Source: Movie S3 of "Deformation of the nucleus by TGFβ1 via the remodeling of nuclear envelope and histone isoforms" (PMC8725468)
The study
The authors treat cultured human cells, mainly the Huh7 hepatocellular carcinoma line, with the cytokine TGFβ1 and study the shape of the nucleus, the proteins of the nuclear envelope and lamina, and the histones.

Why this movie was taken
It follows lamin A, a protein of the nuclear lamina, in living cells together with the chromatin. Huh7 cells express GFP-lamin A (green) and mCherry-histone H2B (red, marks chromatin and so the area of the nucleus); overlap looks yellow to orange. Expression comes from transfected plasmids. The cells are in TGFβ1 (10 ng/mL is the dose given in the methods), and recording started after 24 h of treatment. There is no untreated control in this movie. Live confocal imaging at 37 °C and 5% CO2; the related figure panels are sums of z-stacks. Single panel, both colours merged. The printed clock runs from 0 to 15 h 10 min, counted from the first image and not from TGFβ1 addition; 92 frames, so about 10 min apart. Scale bar 10 µm.

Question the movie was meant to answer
In TGFβ1-treated cells, where is lamin A relative to the chromatin over time, and do its distribution and the size or shape of the nucleus change or stay the same?

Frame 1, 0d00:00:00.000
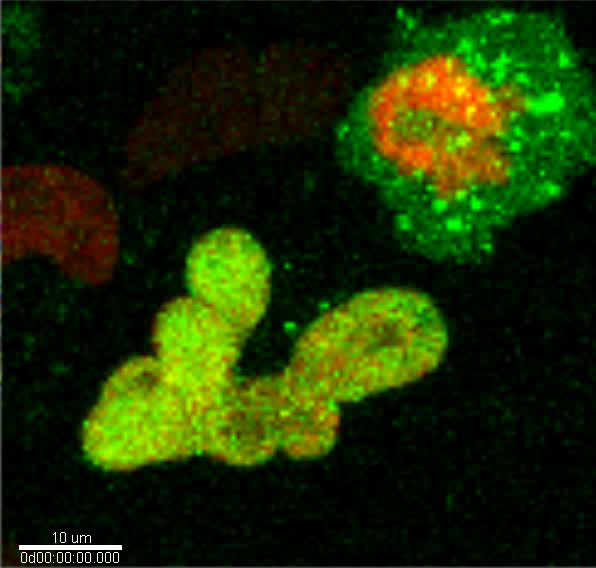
Lamin A normally assembles into a filament meshwork beneath the inner nuclear membrane, where it stiffens the nucleus and tethers chromatin; a smaller pool lies in the nucleoplasm. In mitosis, CDK1 phosphorylation dissolves this meshwork, and lamin A disperses until the daughter nuclei re-form. Here GFP-lamin A and H2B are followed in Huh7 cells already exposed to TGFβ1 for 24 h, to ask whether lamin A stays with the chromatin and whether nuclear form is stable.

The cells start in very different states. The central nucleus, about 35 µm across, is deeply lobed, with rounded lobes joined by narrower necks, although some could be separate nuclei pressed together. Its lamin A coincides with H2B throughout, so it is retained in the nucleus; a summed z-stack would hide much of the rim. Weaker patches inside are probably nucleoli. The lobes differ in their lamin A-to-H2B balance.

In the neighbouring cell, lamin A fills the cytoplasm, with bright clumps, around a compact, ragged chromatin ring. This fits prometaphase, with the lamina disassembled, but a dying cell or aggregates of overexpressed lamin are possible; later frames should discriminate. Two other nuclei, one kidney-shaped, carry H2B but little detectable GFP-lamin A, probably reflecting uneven transfection. Without an untreated control, none of this can yet be attributed to TGFβ1.

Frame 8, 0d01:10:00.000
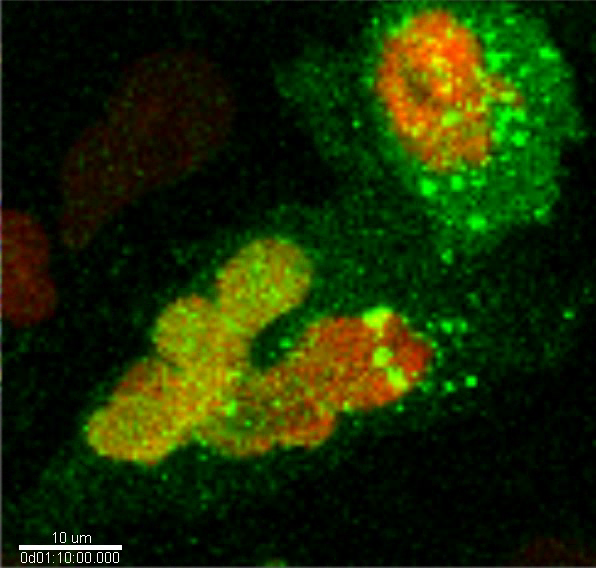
The central nucleus loses part of its lamin A to the cytoplasm, most likely because its envelope ruptures. Between 10 and 20 min the distal lobe of one arm abruptly drops in GFP-lamin A while keeping H2B. Lamin A clumps form at that lobe's tip, puncta gather just outside, and a faint lamin A haze spreads through the surrounding cytoplasm. The other lobes fade more gradually over the next 50 min, as expected if mobile lamin A drains through the narrow necks toward one opening. In other cells, lamin A accumulates as scars at rupture sites, so these clumps may mark the breach. Chromatin stays uncondensed and the lobed outline persists, which argues against mitotic breakdown.

The neighbouring cell keeps its cytoplasmic lamin A, while its chromatin becomes a smoother oval without forming a metaphase plate. My earlier prometaphase reading now looks less likely; this nucleus may have ruptured before recording began, though abnormal mitotic exit remains possible.

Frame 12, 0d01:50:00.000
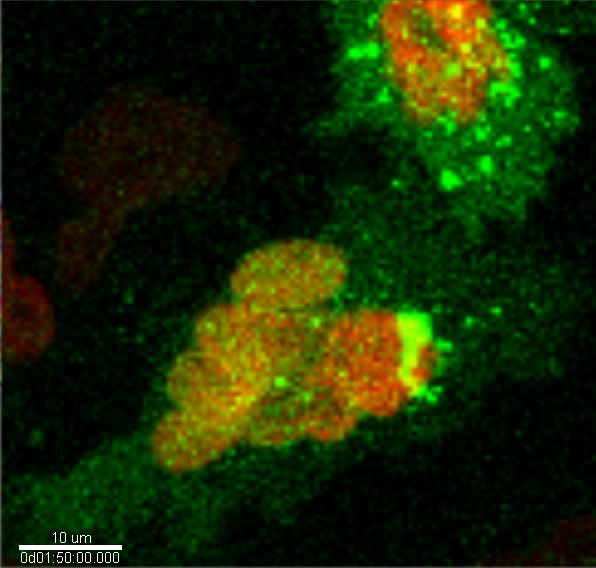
The ruptured nucleus is consolidating lamin A at the probable breach while the rest of its lamin A pool keeps draining. The separate clumps at the distal lobe grow and merge by 1 h 40 min into one dense band about 8 µm long, and the nearby cytoplasmic puncta become fewer and lie closer to it. A little H2B protrudes beyond the band, so lamin A may be forming a collar or scar around herniated chromatin; aggregation of overexpressed lamin A is the alternative. The distal lobe does not refill with lamin A, and the other lobes fade further as the cytoplasmic haze strengthens, especially in the trailing process, so photobleaching alone cannot explain the loss. This gives no sign of recovered nuclear retention.

The lobes also swing together and close the cleft between the two arms, probably under cytoskeletal force on a softened nucleus. A nearby nucleus with little GFP-lamin A narrows into two unequal lobes, so deformation does not require high GFP-lamin A expression. The other lamin A-filled cell keeps its uncondensed chromatin and cytoplasmic clumps.

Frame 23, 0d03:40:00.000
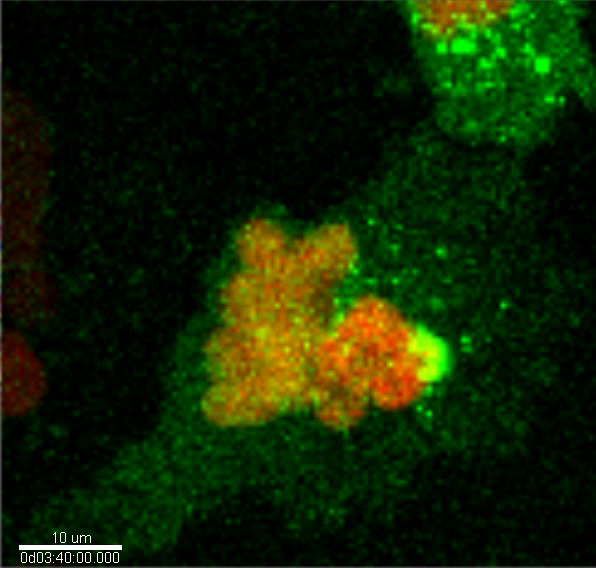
The ruptured nucleus closes its lamin A band into a cap over the probable breach and contracts at the same time. Between 2 h 10 and 2 h 40 min, lamin A spreads over the H2B that protruded beyond the band, then tightens into a knob about 5 µm across. This favours a scar covering herniated chromatin over the open collar I suggested, though retraction of the hernia could contribute. The lobe behind stays poor in lamin A and the cytoplasmic haze holds at a high plateau, so a patched breach, if sealed, has not brought the lost pool back.

The nucleus shortens from about 29 to 24 µm, its projected area falls from about 375 to 315 µm², and its H2B becomes denser. Escape of nuclear contents or cytoskeletal squeezing could cause this; in lamin A-deficient cells, nuclei often contract locally and H2B brightens after severe ruptures (PMC4962089). The other lobes meanwhile change shape within tens of minutes: one extends by 3 h, shortens, and two blunt lobes stand there by 3 h 40 min. The neighbouring H2B-only nucleus rounds up from its two-lobed form, then elongates again as it moves away, so its deformation is reversible.

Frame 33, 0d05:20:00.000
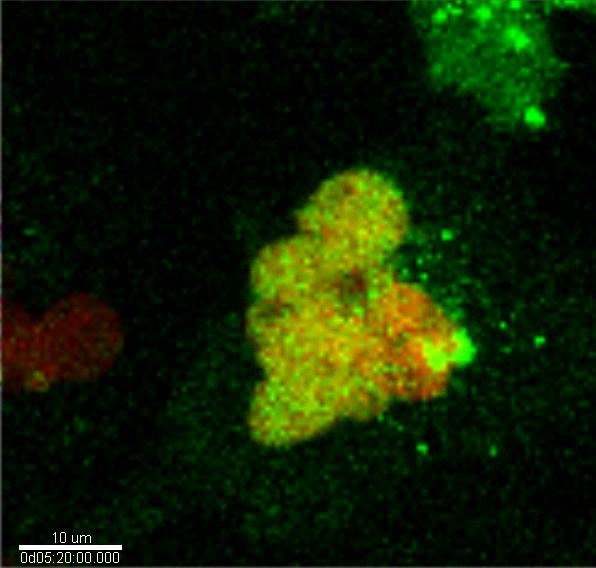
The ruptured nucleus begins to recover its lamin A, which suggests that the breach has resealed and nuclear import is recapturing the escaped pool. GFP-lamin A relative to H2B creeps up across the nucleus from about 3 h 40 min and rises faster after 4 h 30 min. The cytoplasmic haze holds until about 4 h 30 min, then falls to between a third and a half of its peak by 5 h 20 min. Bleaching would not produce this opposite change, and the neighbouring cell's cytoplasm stays full of lamin A. The nucleus also starts to re-expand, from about 315 to 365 µm² in projection.

The distal lobe regains some lamin A but lags behind the others, perhaps because narrow necks or local lamina damage limit refilling. Its cap comes to overlie the lobe and separates into two patches by 5 h 20 min, consistent with scar remodelling. Cytoplasmic puncta persist, so aggregated lamin A is probably not readily imported. The other lobes keep rearranging: one pushes out a thin finger at 4 h to 4 h 20 min and withdraws it by 4 h 30 min, and one broad rounded lobe ends where two stood. Recovering lamin A therefore does not restore a smooth nucleus.

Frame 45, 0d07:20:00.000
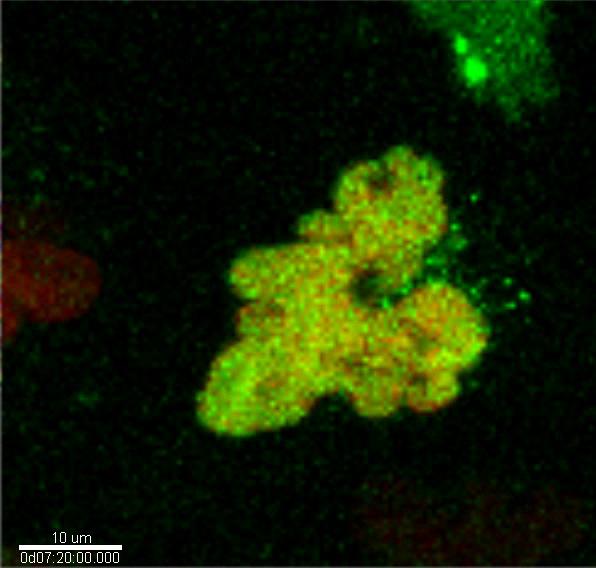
The ruptured nucleus completes most of its recovery, as the remaining cytoplasmic lamin A is cleared, the distal lobe refills and the probable scar disperses. The haze, still clear at 5 h 30 min, falls to its pre-rupture level by about 7 h. The cap's outer part shrinks sharply by 6 h, and the inner patch fades by 7 h, leaving only slight local enrichment. Over the same period, the distal lobe's lamin A-to-H2B ratio rises from about two-thirds to about 85% of that in the main lobes. Lamin A released from the scar may join the lobe's lamina and nucleoplasmic pool, alongside import and exchange through the necks.

The nucleus also regains its size: it lengthens from about 28 to 33 µm, its projected area grows from about 365 to 455 µm², slightly above the starting value, and its H2B becomes less dense. Refilling by import would fit this, but spreading or flattening could too. Smoothness does not return, because the distal lobe subdivides as clefts deepen. The remaining lamin A puncta become fewer and concentrate between the two arms, perhaps gathered near the centrosome. They also reach the central weak patch as it opens toward this cleft, so that patch is more likely a cytoplasmic gap between lobes than a nucleolus.

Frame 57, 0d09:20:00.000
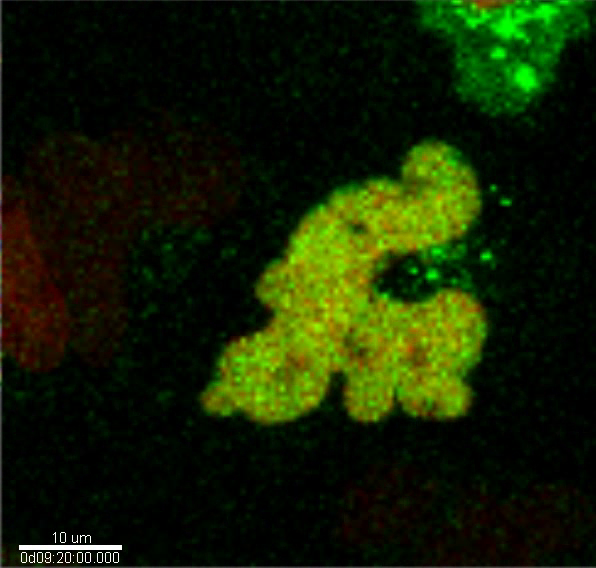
The nucleus keeps its recovered lamin A while its envelope continues to be remodelled, so retention no longer tracks lobulation. Lamin A stays with H2B in every lobe and no haze returns to the cytoplasm, which gives no sign of a second rupture.

The lobes change within tens of minutes: a bud about 3 µm wide, carrying both markers, stands out on a narrow neck at 8 h, is drawn back between its neighbours by 8 h 20 min, and stands out again at 8 h 50 min before being absorbed by 9 h 20 min. If this is one bud, the same stretch of envelope is pushed out and recovered repeatedly without leaking. The upper arm then becomes a smoother curved limb, and another small bud, somewhat poorer in lamin A, forms at the opposite tip by 9 h 20 min. Overall length stays near 34 µm and projected area does not increase, so the nucleus is redistributing its contents rather than growing. The central gap opens fully into the cleft with lamin A puncta inside, confirming it as cytoplasm. Microtubules and motors around a centrosome there might be shaping it, but neither is labelled.

The lamin A-filled neighbour moves back with many cytoplasmic clumps, so it shows no comparable recovery.

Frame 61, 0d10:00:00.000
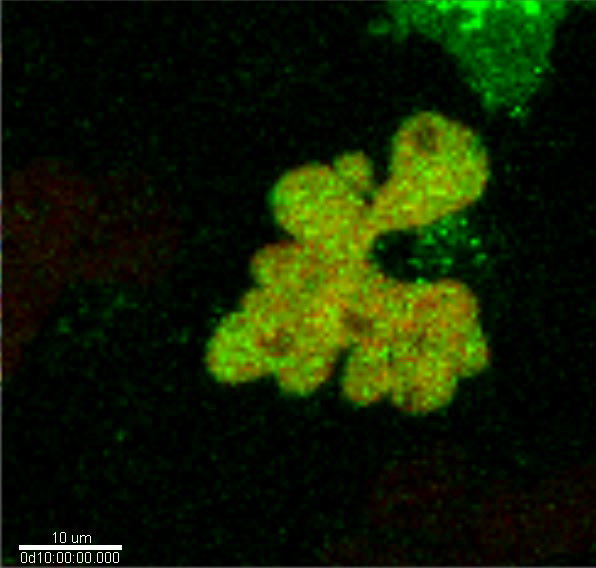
The nucleus keeps its lamin A while the upper arm, a smooth limb at 9 h 20 min, is cut into lobes by a deepening cleft. A weak spot inside that limb opens to its outer edge by 9 h 40 min, so it was probably a fold of cytoplasm between lobes. The end lobe swells and stays joined by a neck about 4 µm wide. Beside the cleft, a small bud persists, while the adjoining lobe tapers to a lamin A-poor, H2B-containing tip at 9 h 50 min, then rounds to about 7 µm with lamin A restored by 10 h. Chromatin flow into a locally weak patch of envelope, with lamin A following, could explain this.

The bud at the opposite tip is absorbed by 9 h 30 min, then that lobe subdivides. No cytoplasmic haze returns, so these deformations occur without evident rupture. The lamin A puncta in the central cleft remain in similar number, so this pool is stable while the lobes around it move.

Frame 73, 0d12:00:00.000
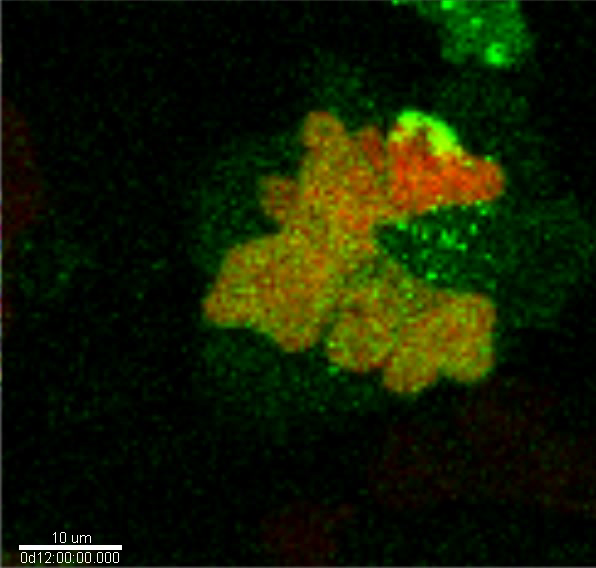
The nucleus ruptures a second time, so its earlier recovery did not make the envelope durable. Between 10 h 50 and 11 h, the end lobe of the upper arm abruptly loses more than half of its GFP-lamin A but keeps H2B, while bright lamin A clumps appear at its tip. Cytoplasmic haze is rising by 11 h to 11 h 10 min and levels off by about 11 h 30 min, weaker than after the first rupture. Lamin A then fades in the bud and lobes nearest the ruptured one, and less in the opposite arm, a gradient that fits drainage through the necks toward one breach. The lamin A-filled neighbour stays bright, arguing against bleaching.

The tip clumps gather into a dense patch about 4 µm long, then form an arc about 8 µm long by 12 h, probably a new scar. In other cells, BAF at ruptures recruits mobile nucleoplasmic lamin A within about 10 min (PMC8909658), which could explain this speed. The chromatin stays uncondensed and new buds form as lamin A drains, and this time the nucleus does not contract. Repeated rupture suggests that persistent lobulation leaves weak envelope sites, though TGFβ1's contribution cannot be judged here.

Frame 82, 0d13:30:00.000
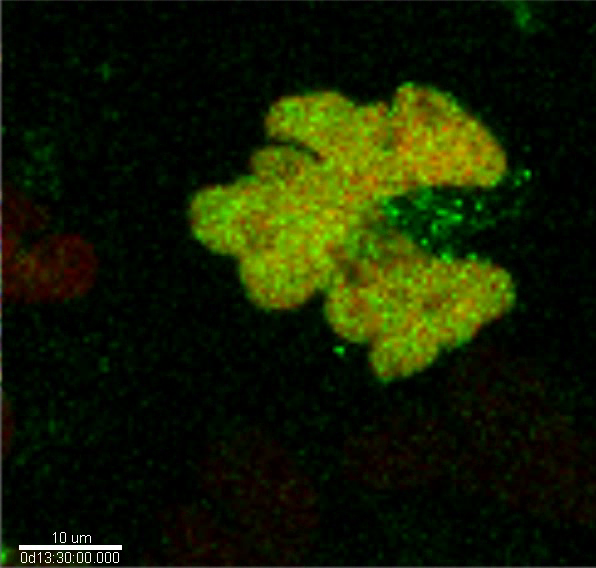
The nucleus recovers from its second rupture faster than from its first, so its capacity to reseal and re-import lamin A seems intact, but the ruptured lobe does not recover fully. The cytoplasmic haze halves by about 12 h 20 min and is close to its pre-rupture level by 13 h, while GFP-lamin A rises across the lobes. The scar arc thins to a faint edge by 12 h 40 min and is barely distinguishable by 13 h. Clearing the haze therefore takes about 2 h after rupture, against nearly 7 h before. Much of the difference lies in the leak itself: the haze starts to fall about 1 h after this rupture, but stayed high for about 4 h after the first. A smaller breach or quicker sealing, in other cells by ESCRT-III, could explain this, but neither is visible here.

The ruptured lobe refills quickly until 12 h 30 min, then levels off at about two-thirds of its earlier lamin A-to-H2B ratio, while the opposite arm returns to its own earlier ratio. Local lamina damage or slow exchange through the neck might hold it there. Lobulation again persists: a bud on the upper arm lengthens into a broad lobe, and the large opposite lobe splits in two by 13 h 30 min. Puncta remain in the central cleft, supporting my view that aggregated lamin A is not readily imported.

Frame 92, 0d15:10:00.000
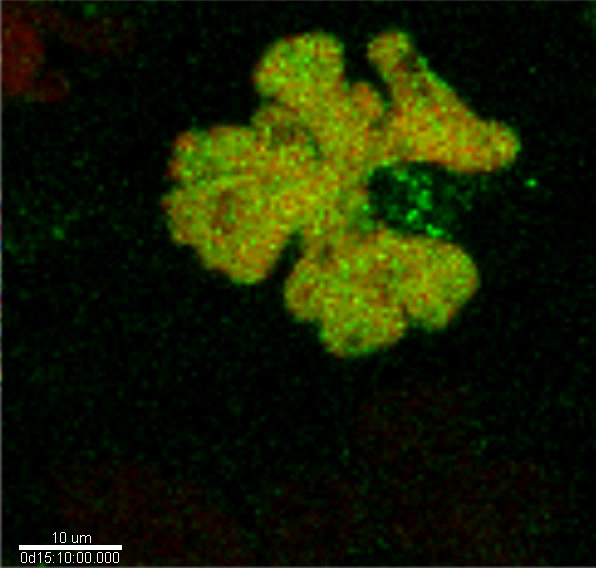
The nucleus probably suffers a third, smaller breach with faster repair. A dense lamin A patch about 3 µm long, absent at 14 h 20 min, appears by 14 h 30 min on the outer flank of the same lobe that ruptured before, while the rest of that lobe dips by about 15% in lamin A relative to H2B by 14 h 40 min. The patch thins from 14 h 50 min and is nearly gone by 15 h 10 min as the lobe regains its earlier ratio. No cytoplasmic haze develops, so leakage was slight, or the patch marks local lamina stress without a full breach. Recurrence there, in a lobe that had not fully refilled, suggests a weakened envelope site.

The lobe stretches into two tapering horns, while a finger on the opposite side, out by 14 h 30 min, is reabsorbed between 14 h 40 and 14 h 50 min. Puncta remain in the central cleft. Over 15 h, then, lamin A is mostly with chromatin but repeatedly escapes and returns. The nucleus stays lobed and ends with a projected area about a third larger than at the start, though its greatest length is similar; spreading and true growth cannot be separated here. Without an untreated control, TGFβ1's role stays open.

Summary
Lamin A normally supports the nuclear envelope, which keeps nuclear proteins in. In this deeply lobed Huh7 nucleus, that barrier appears to fail and recover repeatedly. Between 10 and 20 min, one lobe abruptly loses GFP-lamin A but keeps H2B. Lamin A spreads into the cytoplasm and also collects at the lobe tip, probably as a scar over herniated chromatin (cap complete by 3 h 40 min), while the nucleus contracts. From about 4 h 30 min the cytoplasm clears, reaching its starting level near 7 h; the nucleus regains lamin A and size, with the damaged lobe nearly matched by 7 h 20 min. Resealing and re-import would explain this. A different lobe ruptures between 10 h 50 min and 11 h; the cytoplasm clears by about 13 h, but that lobe regains only about two-thirds of its lamin A-to-H2B ratio. A smaller patch appears there at 14 h 30 min and fades by 15 h 10 min. Rupture is supported by a companion movie of TGFβ1-treated cells, in which GFP-NLS escapes a lobed nucleus as a lamin A patch forms, and returns over the next 2 h or so. Throughout, lobes bud, fuse and split within tens of minutes while chromatin stays uncondensed, arguing against mitosis. Cytoskeletal force on a weak lamina is my guess.

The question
Lamin A mostly coincides with chromatin in the one nucleus that can be followed (0 h, 7 h 20 min, 15 h 10 min), but not constantly. It partly leaves for the cytoplasm and concentrates at lobe tips at 3 h 40 min and 12 h, then returns. Nuclear shape changes continually and stays lobed. Size changes too: length falls from about 37 to 24 µm by 3 h 40 min and returns to 33 to 35 µm, while projected area goes from about 430 to 315 and finally 580 µm²; volume is unknown. The movie answers the descriptive question partly: clearly for this nucleus, but the neighbour's lamin A stays cytoplasmic and rim and interior cannot be separated. TGFβ1's role is untestable here. In a companion movie of untreated H2B-labelled cells, interphase nuclei stay mostly smooth over 6 h, although one indents and rounds again, but they are few and lamin A was not followed.

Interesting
1. Clearing the cytoplasm takes nearly 7 h after the first rupture and about 2 h after the second, mainly because the first leak lasts longer (about 4 h against 1 h). The second haze is also weaker, so a smaller breach is my preferred reading: in lamin A-deficient cells, recovery time scales with rupture severity and is longer, not shorter, in repeatedly rupturing nuclei (PMC4962089). I am fairly confident of rupture, unsure of the cause. Test: image NLS-mCherry, BAF and CHMP4B with lamin A in treated and untreated cells, including low or endogenous lamin A expression.

2. The nucleus shrinks by about a quarter in projection, with denser H2B, while leaking the first time, then re-expands as lamin A returns; it does not shrink in the second rupture. It may deflate when a leak is long and refill through import, or actomyosin may squeeze it. Confidence is low, since rounding and flattening could also do this. Test: measure three-dimensional volume through rupture, with import blocked by importazole or contractility by blebbistatin.

3. Lamin A puncta persist in the cleft between the arms after diffuse lamin A returns. They could be aggregates gathered at the centrosome, where microtubules might also indent the nucleus. The location is clear; the mechanism is a guess. Test: label centrosome and microtubules, then add nocodazole or a dynein inhibitor.

